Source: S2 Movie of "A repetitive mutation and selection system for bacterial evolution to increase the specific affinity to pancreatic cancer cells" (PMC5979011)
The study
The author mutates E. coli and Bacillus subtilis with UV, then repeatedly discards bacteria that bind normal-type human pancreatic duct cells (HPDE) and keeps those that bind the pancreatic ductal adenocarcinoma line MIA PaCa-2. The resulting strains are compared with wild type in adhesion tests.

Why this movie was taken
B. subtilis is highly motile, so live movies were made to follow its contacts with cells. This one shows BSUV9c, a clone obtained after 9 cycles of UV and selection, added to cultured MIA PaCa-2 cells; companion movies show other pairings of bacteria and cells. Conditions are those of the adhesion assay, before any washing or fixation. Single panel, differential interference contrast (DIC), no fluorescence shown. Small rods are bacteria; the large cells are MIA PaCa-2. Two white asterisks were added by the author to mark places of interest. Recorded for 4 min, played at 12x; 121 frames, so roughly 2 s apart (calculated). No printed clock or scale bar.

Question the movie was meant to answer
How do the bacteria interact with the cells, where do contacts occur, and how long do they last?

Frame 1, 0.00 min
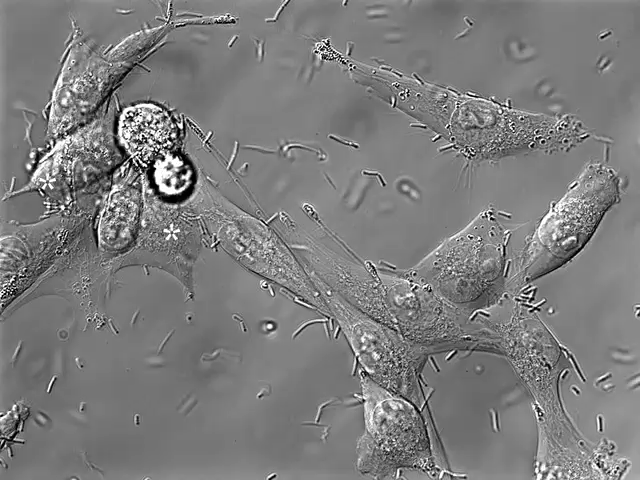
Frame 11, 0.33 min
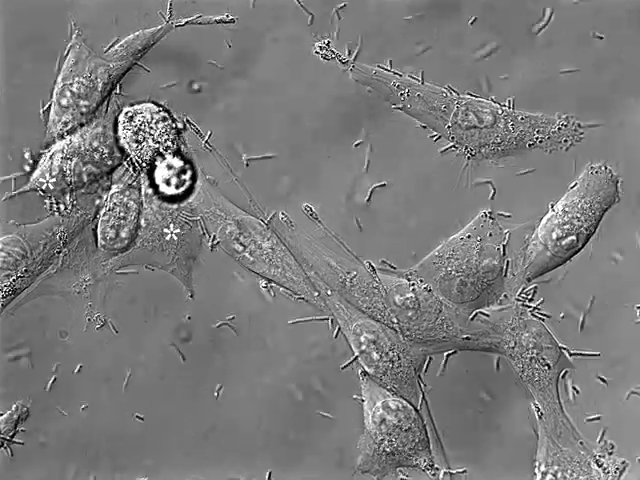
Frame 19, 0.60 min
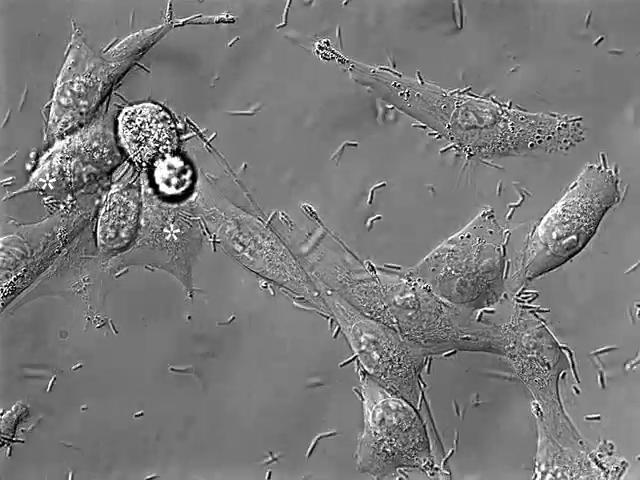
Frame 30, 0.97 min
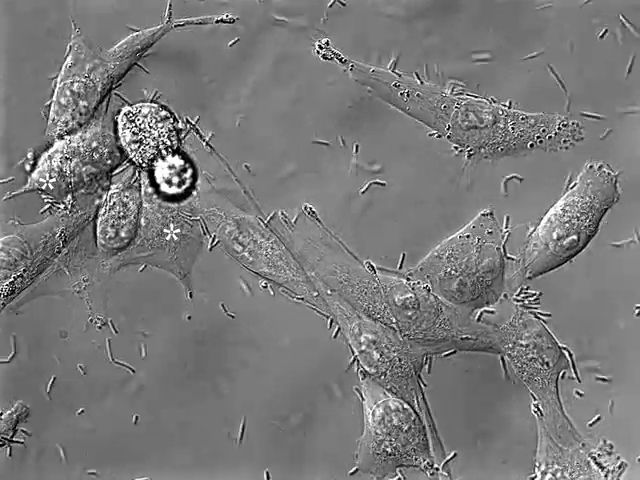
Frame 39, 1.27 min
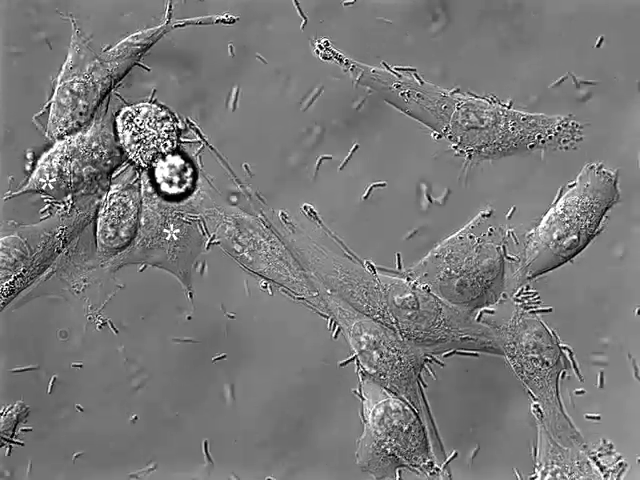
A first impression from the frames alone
A stuck chain appears to pass from near-locked to turning to released, while keeping its bend. Frames and earlier frame-by-frame notes: the chain keeps one place in a few poses until about 1.27 min, turns in one apparent sense from about 1.30 min, and leaves its spot just after 2.83 min. The V shape is recognisable in many sheet frames, whereas chains on cells fold at a similar joint. Established: a flagellum stuck to a surface can let its motor turn the body. Inference: weakening of secondary contacts could first free the motor and later let the last tether fail, so adhesion would be lost in steps. Motor restart is an alternative. The 2 s sampling leaves true speed and sense unknown.

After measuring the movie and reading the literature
Stuck bacterial chain pauses, turns, then lets go
One bent pair of joined Bacillus rods, held to the glass by one end, sat nearly still for over a minute, then turned about that end for about 94 seconds and came away; other tethered rods nearby also pause and turn, and half of those that paused never let go.

For 1 chain of 1, the first reader's description is right. The cause is untested: no flagellum is visible, and 2 s sampling cannot tell a stopped motor from a held one.

A bent chain of two Bacillus rods on bare glass is held at one end. A fitted chain puts the axis within about 1 px of the same spot before and after turning begins. For 39 frames the free part wanders slowly in both directions (median 8 deg per 2 s). From frame 40 to 86 it steps about 110 deg every 2 s in one apparent sense, with order that random poses cannot give (R 0.83, n=47). The bend keeps its hand in 43 of 43 clean late frames, and the chain is gone in frame 87.

A motor acting through a stuck flagellum is the natural inference. Regular steps and a drag estimate argue against many hidden turns; published stall torque for this species is about 2200 pN nm. The true sense remains open.

What held the chain at first is not settled. The outer limb was as crisp as the inner while still and faded after turning began, even at matched angles; a freed limb or motion blur would both do this. A firm second anchor is unlikely, since the outer limb moved while 'locked'. Motor restart is as likely.

The stepwise-loosening idea finds little support elsewhere. Of ten pivoting sites picked in this movie, six had a still run; three later released and three stayed. A second chain 48 px away goes still, turning, gone, but its still run is only frames 2-6, it had moved just before, and it is not independent. Its first swing, in frame 7, probably knocked the first chain's outer limb aside, although direct contact was not measured.

Pivoting rods also occur in the wild-type movie (five sites, three lost), so tethering and leaving are not special to BSUV9c; directed turning was not shown there (0 of 4 tracked, against 6 of 8 in the mutant movie), with poorer contrast. No other movie shows the clear order.

The passages read and figures opened in the paper treat polar attachment to cells and its duration, not turning on glass. The nearest opened paper scores rotating, stopped and detached P. aeruginosa, mostly in the order rotating to stopped; another shows rotation aiding departure. What remains new is one well-resolved chain in the opposite order. Fast imaging of many isolated chains with labelled flagella would decide.

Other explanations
1. Motor stopped then restarted on an unchanged tether (about 45%). For: pivot unchanged at onset; pauses that end without release at other sites. Against: lost distal contrast, if not blur. Untested.
2. Mechanical trigger by other chains (about 25% as a contributor; overlaps with both main readings). For: frames 7 and 40, crowding in 83-85. Against: early step size unrelated to local clutter (rho -0.11, p 0.51).
3. Turning throughout, early phase aliased: rejected, under 3%; needs near-whole turns every 2 s for 39 frames with sharp limbs.
4. Random pivoting: rejected for this chain's late phase (R 0.83); not rejected for the wild-type sites.
5. Chain replacement: under 5%; same pivot, limb lengths and hand of bend.
6. Codec or focus artefact: rejected for the transitions; could add to limb fading.

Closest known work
Nearest opened: PMC6855561 (passages). P. aeruginosa tethered by flagellin antibody, cells scored rotating, attached or detached. Same: the same states. Differs: mostly rotating to stopped and attached, single polar flagellum. What is left as new: the opposite order in one peritrichous B. subtilis chain, resolved frame by frame.
PMC12802323 (passages): flagellar rotation promotes surface departure of P. aeruginosa. Differs: flow, species, no pause first.
PMC5380961 (passages): B. subtilis motor stall torque about 2200 pN nm; used for load only.
PMC5491521 (abstract only): reversible tethers detach and reattach singly.
PMC3963450 (abstract only): B. subtilis flagellum senses blocked rotation; context.

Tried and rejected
Measurements against the reading:
- Still runs do not predict release: of 10 pivoting main sites, 6 had a run of at least 4 still steps; 3 of these released (chain 1, chain 2, (82,409)) and 3 stayed ((245,165), (135,416), (601,378)); 0 of 4 without one released. One-sided exact p about 0.17 by hand. (82,409) turned before its short still run, and 45 frames passed between that run and loss.
- Turning is not shown to promote release: 6 of 15 pivoting sites (10 main, 5 wild type) lost their rod against 0 of 4 largely still main sites, p about 0.18 by hand.
- Directed turning passed the p=0.001 line at 6 of 8 main sites tracked and 0 of 4 wild-type sites. Short rods have a 180 deg ambiguity and wild-type contrast is lower, so this is not a strain comparison. Apparent means differ between sites.
- Chain 2 is a weak repeat: its still run is 5 frames (2-6), its pose differed in frame 1, and it can reach chain 1, so it is not independent.
- No relation of early step size to clutter. Automatic gap does not show contact at frame 7.
- A check scores empty background before arrival as 'locked' and misses the pause at (233,316) frames 28-32 seen by eye.
Sites were chosen by eye from mean maps, so counts are not a census.

